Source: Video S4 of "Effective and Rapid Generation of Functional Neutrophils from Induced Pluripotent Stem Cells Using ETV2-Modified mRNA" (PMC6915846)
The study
The authors transfect human induced pluripotent stem cells (hiPSCs) with modified mRNA for the transcription factor ETV2, culture them into myeloid progenitors, then treat these with G-CSF and the retinoic acid agonist Am580 to make neutrophils without serum or feeder cells. They test how the resulting cells function.

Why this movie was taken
It is one of the functional tests. hiPSC-derived neutrophils, from progenitors collected 8 or 12 days after ETV2 transfection, were mixed with live Pseudomonas aeruginosa (a bacterium) in buffered salt solution, plated on fibrinogen-coated glass and imaged at 37°C with a 60× oil objective. The exact hiPSC line is not stated for this movie. Single greyscale panel; no fluorescent marker is described for this assay, and no label in the frames identifies individual objects. Scale bar 10 µm. The printed clock runs from 00:00 to 42:15, read here as minutes:seconds, so roughly 5 s apart (calculated, not stated).

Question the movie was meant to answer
How do the hiPSC-derived neutrophils behave when live bacteria are present, in their movement and in any interaction with the bacteria?

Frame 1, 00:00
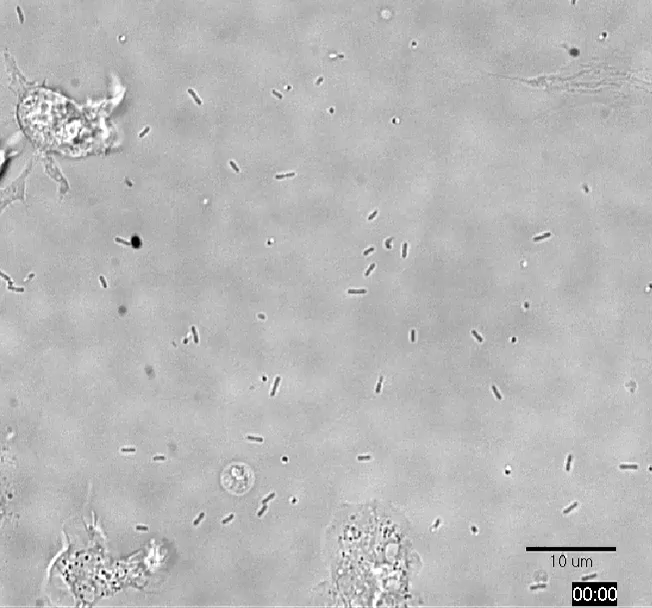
Neutrophils made from human iPSCs are sharing a fibrinogen-coated surface with live *Pseudomonas aeruginosa*, and the test is whether these lab-made cells can find, engulf and contain a real pathogen. In blood neutrophils, β2 integrins such as Mac-1 grip fibrinogen, while receptors for formylated peptides and other attractants bias Arp2/3-driven actin growth toward the source. Myosin II retracts the rear. On contact, phagocytic receptors drive a membrane cup around the bacterium, and granules then fuse with the sealed phagosome. No serum opsonins are mentioned here, so uptake may depend on direct recognition.

At the start, the bacteria are scattered as separate rods about 2 µm long, with some dots probably being rods seen end-on; most lie in open space between the cells. The neutrophils are already adherent and active-looking. The upper-left cell has a raised ruffle on one side and thin, attached extensions on the other, suggesting polarity, though one frame cannot give its direction. The two lower cells are spread and full of granules and vacuoles; whether any hold bacteria already taken up is unclear. A thin, streaked sheet at upper right is probably the edge of another spread cell, and the 4 µm round body may be a cell fragment. No capture can be claimed yet.

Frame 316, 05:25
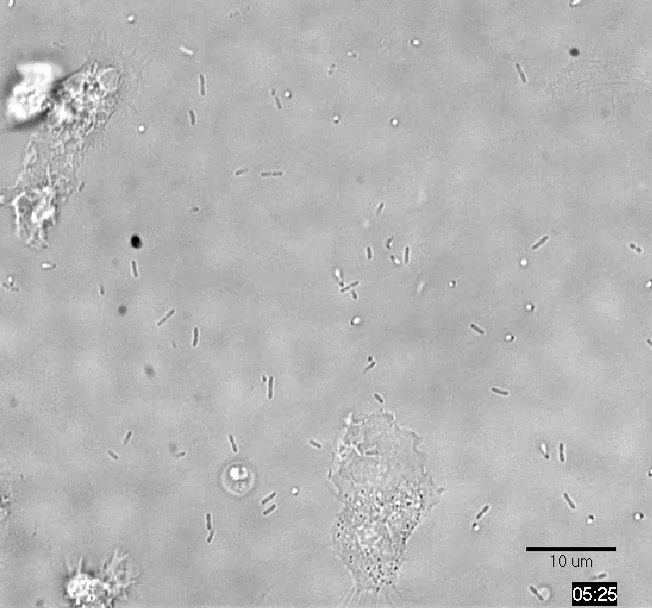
The neutrophil at lower centre has polarised and is crawling onto bacteria in its path. For the first minutes it mostly reshapes its edge. From about 02:40 it pushes out ruffles, then a broad, granule-poor sheet that advances roughly 8 µm by 05:25, about 3 µm/min. The granular body follows, and thin strands, probably retraction fibres, trail at its rear. This fits actin-driven protrusion with myosin-driven retraction. The rod the authors' arrow marks first stays almost in place while ruffles reach it at about 04:20; it then lies within the outline of the front. That could be a phagocytic cup or simply a sheet spread over it, so sealed uptake isn't shown. A second marked rod sits just beyond the edge, though chemotaxis toward it is unproven.

A second, rounded cell slides in from beyond the field edge, passes over the upper-left neutrophil between 00:30 and 01:00, and comes to rest against its other side by 03:11; so quick a passage suggests weak adhesion. The neutrophil beneath swaps fronts: its first ruffles fade and from about 04:10 a sheet extends the other way over where a rod lay, possibly capturing it. The lower-left cell contracts and rounds up by 04:00, then raises a new ruffle at the border by 05:10.

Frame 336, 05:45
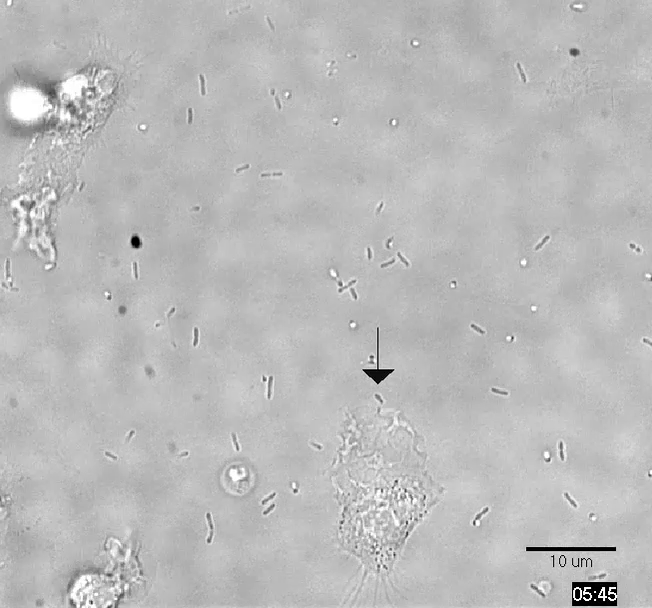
The upper-left neutrophil reaches for a bacterium. Its lower ruffle, probably driven by branched actin growth, narrows into an arm that extends about 2 µm in 20 s, faster than the lower-centre cell's earlier average. The rod stays nearly still as the arm approaches, and the tip meets it only by 05:45. This shows contact but not yet engulfment, and aim is suggested rather than proven. The second cell resting against it draws into a smooth, raised round mass, still joined by a neck of contact, consistent with cortical contraction and little grip on the glass.

The lower-centre neutrophil is now mainly bringing up its rear. Its granular body moves forward by roughly 2 µm, leaving longer strands behind, consistent with myosin-driven contraction against lingering adhesions. Its front gains little, but nears the rod the authors now mark, which remains visible and outside the cell. The rod previously overrun is no longer distinct among the ruffles, so its uptake is unresolved.

The lower-left cell stays at the border and keeps extending its ruffle.

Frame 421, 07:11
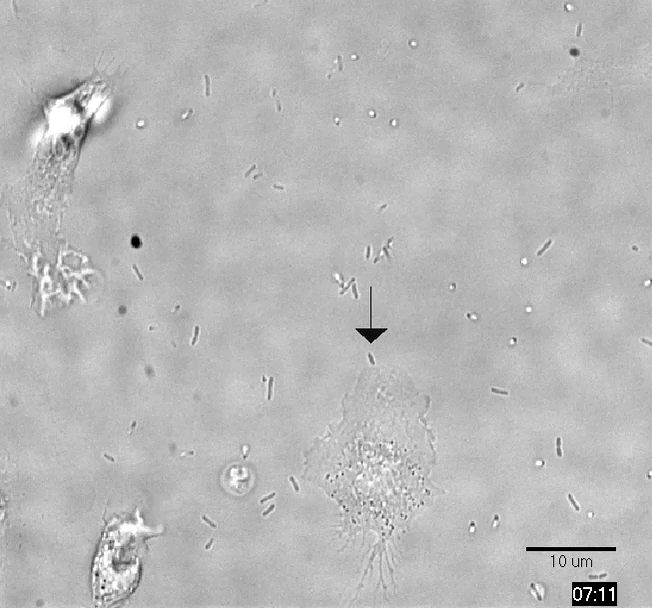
The lower-centre neutrophil crawls over the marked rod and continues straight to another. Its sheet flanks the rod by 06:16 and covers it by 06:41. The front then closes on the next marked rod, which has barely moved and remains outside. Front and granular body both advance about 4-5 µm in 86 s, suggesting that actin protrusion and rear contraction are now coupled. Stretched retraction fibres mark adhesions still holding. The successive encounters suggest guidance, but the rods lie along its existing path. The covered rod is reduced to a faint streak at almost the same spot, so it may be engulfed or simply lying beneath the sheet.

The upper-left neutrophil opens its arm into a branching, ruffled front and advances about 5 µm while its rear stays anchored, stretching the cell. The second, loosely attached cell swings across its granular body, so their outlines overlap.

The lower-left neutrophil crawls back into view, exchanging a smooth lobe for a thin arm. Nearby, two rods that had pivoted into end-to-end contact swing apart again; they were already separate before touching, so this is movement on the glass rather than division.

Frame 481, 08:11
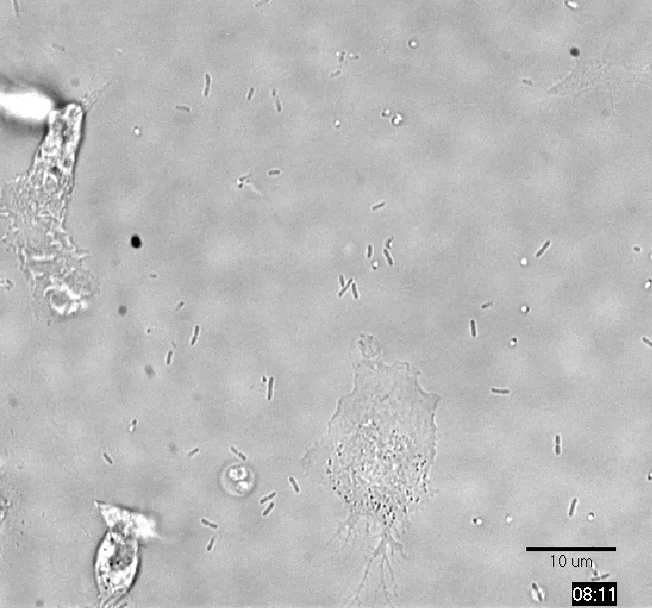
The lower-centre neutrophil makes its most convincing engulfment attempt so far. Instead of advancing its whole front, it concentrates growth on the rod the authors mark. The sheet's tip meets the rod by about 07:36 and thickens there, and by 08:11 a narrow, rimmed projection some 3 µm long occupies its place. The rest of the edge barely advances. This local switch fits contact-triggered actin assembly building a phagocytic cup. That rod is no longer distinct, but closure isn't resolved. The rod covered at 06:41 shows again from 07:56 as a dark dash within the cell's outline, within about 1 µm of where it was covered, so it has stayed under or in the cell without being carried far. Meanwhile the cell's side draws in, consistent with contraction.

The upper-left neutrophil folds its branching front into a compact, curled ruffle. Between 07:31 and 07:46 the second cell swings outward, still touching the neutrophil's rear. A nearby rod vanishes after 08:01 without cell contact, probably by detaching.

The lower-left neutrophil spreads a thin, rounded veil around 07:31, then folds it into a thick head on a narrow neck.

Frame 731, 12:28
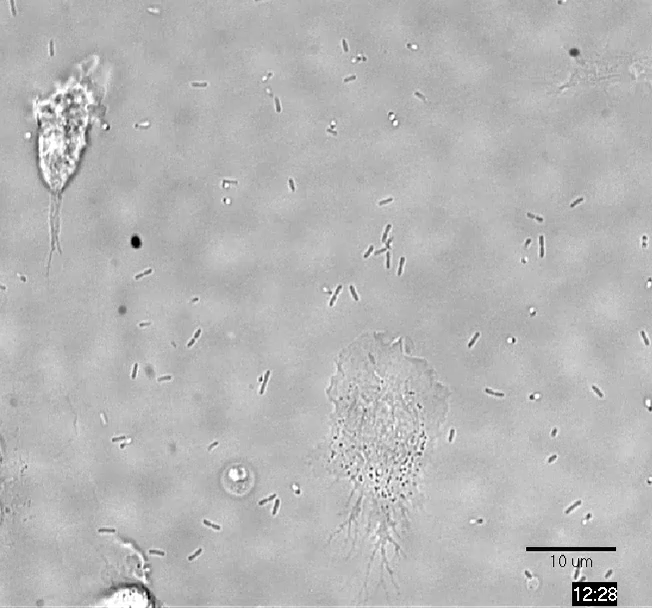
The upper-left neutrophil reverses its polarity. By 09:37 fresh ruffles sprout from its former rear, while the old front loses its ruffles by 10:17, then narrows from a sheet into a thin, forked tail by 12:28. The granular body rounds up behind the new front, which gains only about 4-5 µm. This suggests branched actin assembly, probably steered by Rac and PI3K, has moved to the opposite pole while RhoA-myosin contraction takes over the old one. The trigger is unclear. The second cell pulls away by 08:52 and is gone by 09:37, and its departure may have freed that end.

The lower-centre neutrophil pauses but holds on to a bacterium. Its rimmed projection merges into a broad sheet by 10:17, and from 09:12 one rod is distinct inside it, where the marked rod was enclosed. The rod stays within the cell's outline for over three minutes, tilts, and by 12:28 has shifted about 1 µm inward toward the granules while the edge spreads past it. Retention with inward movement favours uptake, although a rod pinned beneath the sheet could also pivot. Retraction fibres barely shift.

The lower-left neutrophil rounds up by 09:37, moves largely out of view, then raises a thin curved ruffle among rods by 12:28. Many rods remain uncaptured.

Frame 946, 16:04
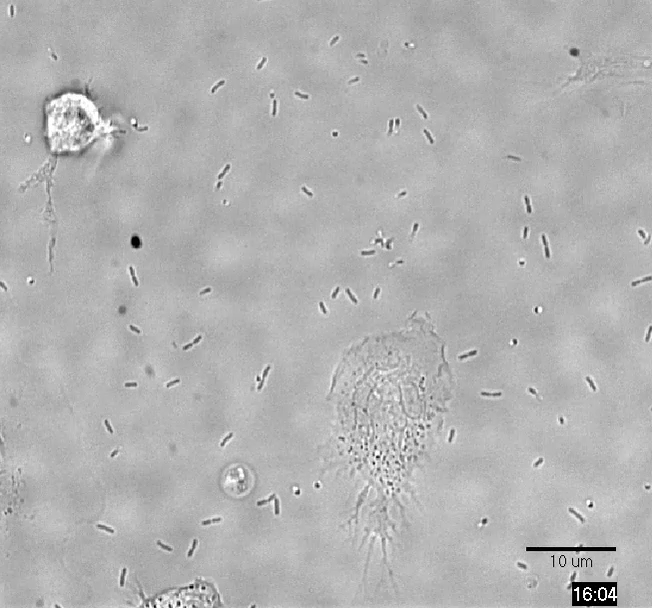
The upper-left neutrophil abandons its new front and turns sideways toward bacteria beside it. By 13:38 its upper ruffles shrink, then its body shortens from about 11 to 7 µm and rounds up, probably through actomyosin contraction. The old tail stays anchored, lengthening and sprouting side branches, which may hold the cell back. From 13:38 blurred veils, probably lifted off the glass, sweep from its flank. At 14:54 a tapered arm extends past the nearest bacterium and by 15:14 reaches the next one; the nearest stays visible against the arm throughout. The arm has shrunk back by 15:29, leaving both, and a new one meets a rod at 16:04. This is repeated probing, with no proven uptake.

The lower-centre neutrophil still barely travels, but builds a small ruffled lobe at one front corner. The rod inside its sheet moves on toward the granules and fades by 13:18. Curved outlines emerge there later; these could be nuclear lobes, vacuoles or membrane folds. A rod touching its flank remains outside.

The lower-left neutrophil returns with a tall ruffle that flattens into a granular, spiky margin. Uncaptured rods pivot and relocate, probably through flagella or type IV pili.

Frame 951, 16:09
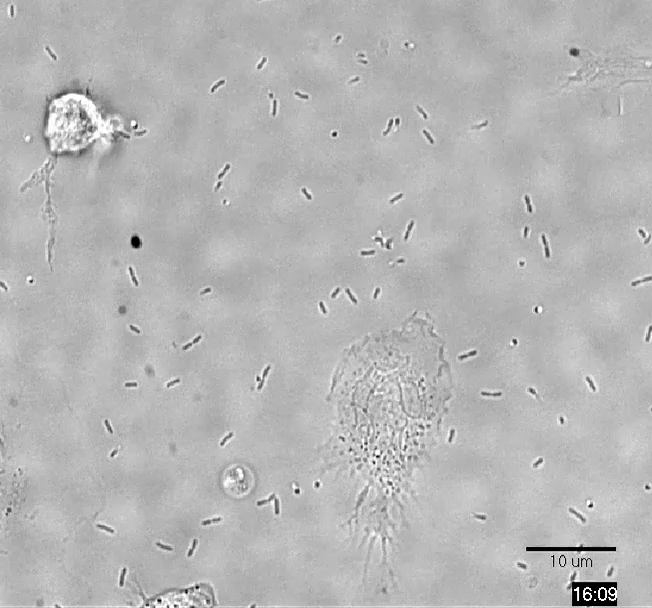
The upper-left neutrophil keeps its arm on a bacterium but hasn't enclosed it. Over these 5 s a small rounded ruffle builds above the arm, while the blurred veil below it fades, perhaps because actin assembly is moving toward the contact or the veil is just changing height. The bacterium, only a short streak at 16:04, now shows as a nearly full-length rod projecting from the arm's tip. It may have tilted flatter while held at one end, or the arm may have uncovered it. Either fits tethering or an open phagocytic cup, not sealed uptake. The cell body and anchored tail barely shift. A second rod just beyond the tip pivots slightly and stays outside.

The lower-centre neutrophil holds its position. Several free rods tilt, shift or newly appear far from any cell, so bacterial motility or loose attachment, not neutrophil pulling, could explain small rod movements here.

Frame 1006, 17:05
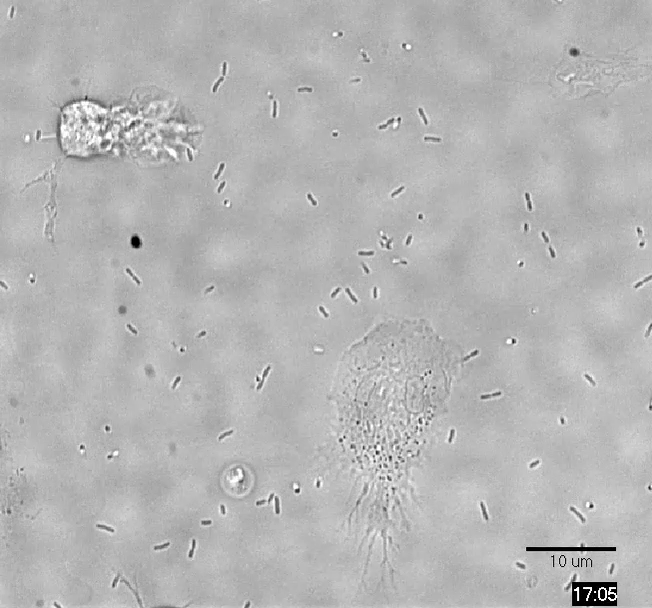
The upper-left neutrophil commits its sideways probe to a real leading edge. The narrow arm forks by 16:29, thickens into a mass of ruffles, then edges itself with a thin veil by 17:05. It gains about 8-9 µm in 56 s, roughly three times the lower-centre cell's early pace. This fits a burst of branched actin assembly, possibly reinforced by bacterial contact. The granular body moves only about 1.5 µm. The old tail shortens from its far end, suggesting its adhesions are releasing, and a thin strand at the rear now runs to a rod, probably a retraction fibre.

The two contacted rods become hard to follow among the ruffles. From 16:40 a rod rides forward with the front, so it is probably tethered or pushed; sealed uptake remains unproven.

The lower-centre neutrophil flattens its ruffled lobe and extends a small corner that reaches a neighbouring rod without covering it. The lower-left cell withdraws, leaving thin fibres, while the upper-right cell spreads a broader sheet.

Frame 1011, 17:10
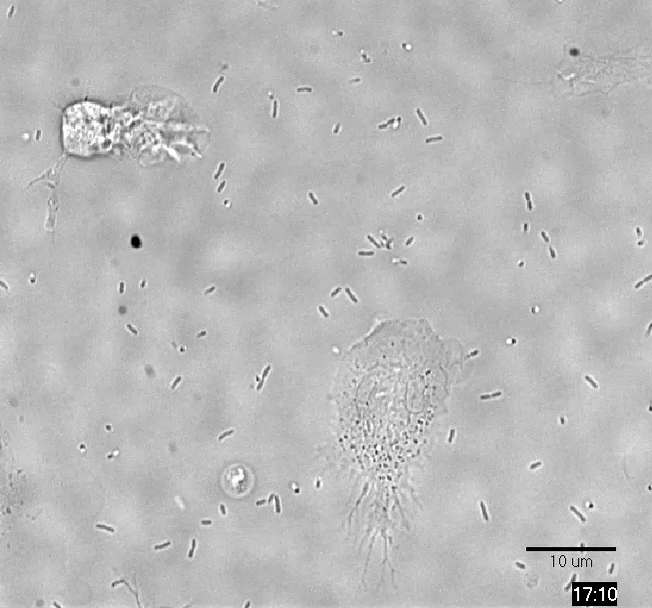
The upper-left neutrophil keeps driving its new front outward while letting go at the back. Its thin veil widens around the ruffles and gains almost 1 µm in 5 s, matching the pace of the preceding burst, while the granular body moves only about 0.3 µm. The old tail shortens by roughly 1 µm, and the strand to the rod behind the cell disappears without shifting that rod. This fits rear adhesions and a retraction fibre releasing, probably under myosin tension. The rod riding at the front now blends into bright ruffles, so uptake remains unresolved.

The lower-centre neutrophil restarts local protrusion. Its corner swells into a curved veil that overlaps the near end of the neighbouring rod, leaving the far end exposed. This could be an early phagocytic cup or simple spreading over it.

Away from the cells, a long bacterium is replaced by two short rods about 2.4 µm apart, possibly separated daughters or unrelated arrivals. Other rods tilt, vanish or appear, consistent with swimming and loose attachment.

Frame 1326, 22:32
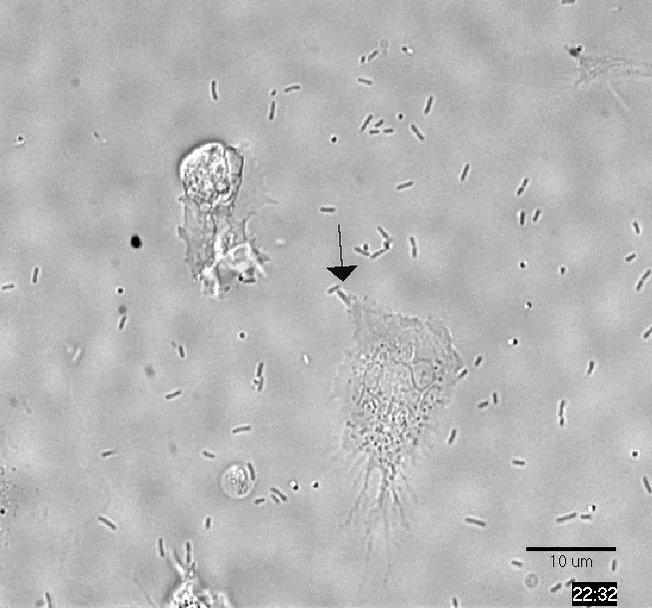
The upper-left neutrophil turns its front roughly 90° at a pair of bacteria and crawls onward as one cell. Its ruffles touch the marked pair by 17:45, and by 18:30 neither rod is distinct; capture is likely, closure unproven. A third bacterium just beyond, first seen as a dot, is still a distinct rod among the ruffles at 18:55. Branched actin growth then apparently shifts to that side, while the former front becomes a thin, spiky sheet that shrinks. With its tail freed, the granular body follows, travelling about 14 µm in 5 min, so protrusion and contraction are recoupled. A dark rod lies at the new front from 21:31 and is still visible there at 22:32.

The lower-centre neutrophil's corner veil pulls back by 18:10, leaving the neighbouring rod outside, which weakens the phagocytic-cup reading; the edge touches that rod again later without covering it. After 21:31 the cell instead sends a pointed corner several micrometres toward another marked pair, touching one rod.

The lower-left neutrophil returns and extends a forked arm to two nearly stationary rods. Local attractant sensing could explain these reaches, but chance encounters remain possible.

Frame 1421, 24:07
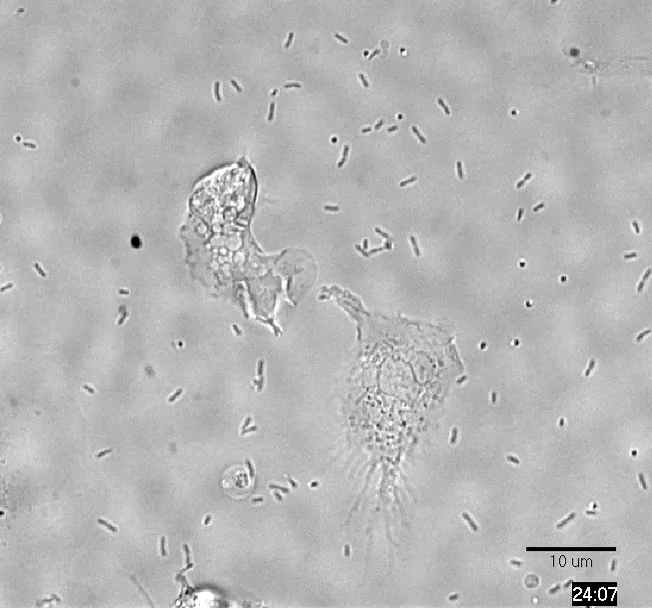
The lower-centre neutrophil makes a targeted capture attempt, growing a narrow arm while the rest of the cell stays put. By 22:47 its corner forks around the near marked rod, which is then lost among the folds. The tip gains only about 3 µm and wraps the outer rod from 23:32, but a dark rod shape stays at the very end of the arm to 23:52 and two short dark segments remain there at 24:07. Actin assembly is probably confined to the contact. The near rod is probably captured; the outer one is held, but sealed phagosomes are not resolved.

The upper-left neutrophil converts upright ruffles into a spreading front. It advances about 4-5 µm and swells a smooth, rounded veil toward the other cell's arm, without touching it. Clear vacuoles appear behind the ruffles from about 22:47 and multiply by 24:07. These are probably macropinosomes from closing ruffles, though phagosomes or existing vacuoles exposed by flattening are possible. Short dark bars lie beside them at 24:02, which could be ingested rods or membrane folds.

The lower-left neutrophil withdraws its fork and rounds up, leaving both rods outside, although a thin tether still runs to the end of one.

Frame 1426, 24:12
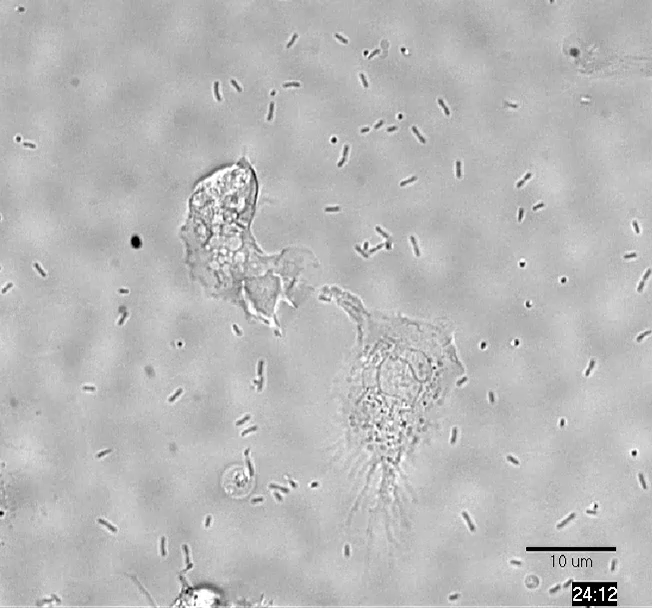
The upper-left neutrophil begins remodelling the veil it had just swollen toward its neighbour. The smooth, rounded outline becomes fainter and wrinkled without moving appreciably outward, while the upright ruffles beside it shift by less than 1 µm. The veil may be settling onto the fibrinogen as its actin network remodels, although a small height change could look similar. The vacuoles, the short dark bars beside them and the granular body barely move, so no new uptake is evident.

The lower-centre neutrophil keeps its arm in place, with the dark segments still at its thick tip. They show no inward movement, so closure around the outer rod remains unresolved. The rod at its opposite flank still lies outside.

Bacteria away from the neutrophils remain mobile: one seen end-on is replaced by a short rod at nearly the same spot, consistent with tilting, and two touching rods separate slightly. At upper right, the spread cell's edge loses its distinct knob and fibres, suggesting local retraction or flattening.

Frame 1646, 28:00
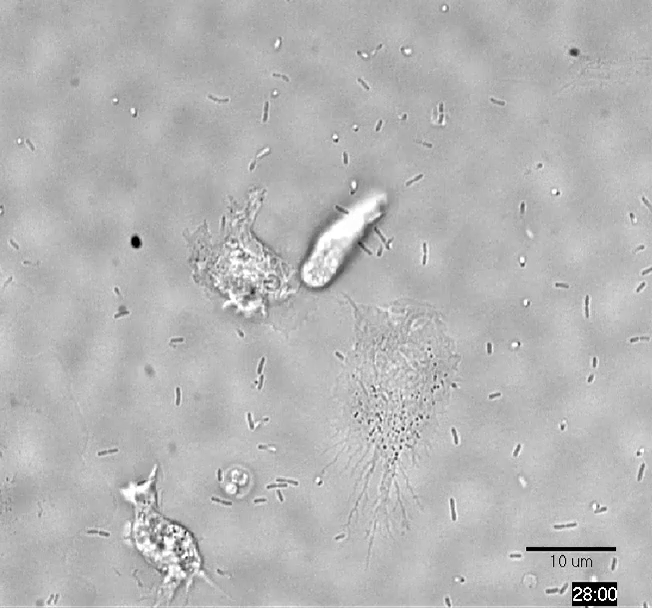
A further, faster neutrophil-like cell passes between the two established neutrophils. It first pokes in at the field's lower border at 25:04, slips back, re-enters by 25:59 and covers roughly 24 µm between 26:09 and 26:44, too fast for ordinary crawling, so it's probably loosely attached and partly carried. It then slows, extends two arms by 27:25 and stretches into a tall, elongated body. By 28:00 it overlaps a rod cluster, but rods still protrude beside it, so uptake isn't shown.

The upper-left neutrophil's veil spreads, meets the lower-centre cell's arm by 24:48 and ruffles there. After the newcomer arrives, the veil withdraws, perhaps through contact repulsion or myosin contraction. The granular body moves forward above a stretched tail. From 24:59 it carries ringed bodies about 2 µm wide with dark contents, and one stays with it to 27:45; these may be phagosomes holding bacteria.

The lower-left neutrophil resumes pursuit of the two rods it had released: its front covers the marked one by 25:39, while the other stays outside to at least 25:59; then the whole cell crawls into view. Capture of one is likely, closure unproven.

The lower-centre neutrophil stays anchored while its arm thins to a strand; its vanished vacuole-like outlines probably reflect focus moving toward the glass.

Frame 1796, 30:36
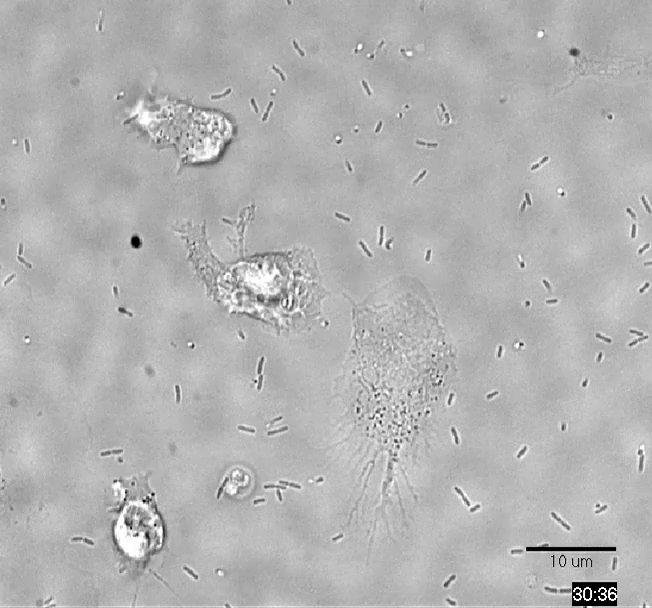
The newcomer neutrophil now settles onto the fibrinogen and crawls. At 28:25 it sends an arm toward the upper-left cell, then repolarises and by 28:50 leads with ruffles, trailing a rounded rear knob. Its front and rear both move about 16-17 µm in the next 50 s, close to 20 µm/min and several times the lower-centre cell's early pace, while it flattens into a thin sheet by 29:41. It then contracts and slows, building a ruffled front with a rod at its edge. This fits integrin adhesion replacing loose contact. The rod cluster it overlapped at 28:00 was left outside, so it passed over those bacteria without taking them up.

The upper-left neutrophil shifts its body about 2 µm away from two anchored, thinning tails and spreads a veil on the opposite side. Narrow loops persist near that veil; they could be phagosomes or membrane folds.

The lower-centre neutrophil replaces its ruffled edge with a smooth sheet that gains roughly 3 µm, mostly after 30:06, without moving its body. The lower-left cell extends a tall arm by 28:50, then flattens, withdraws it and rounds up; a rod touching its flank stays visible, with no capture.

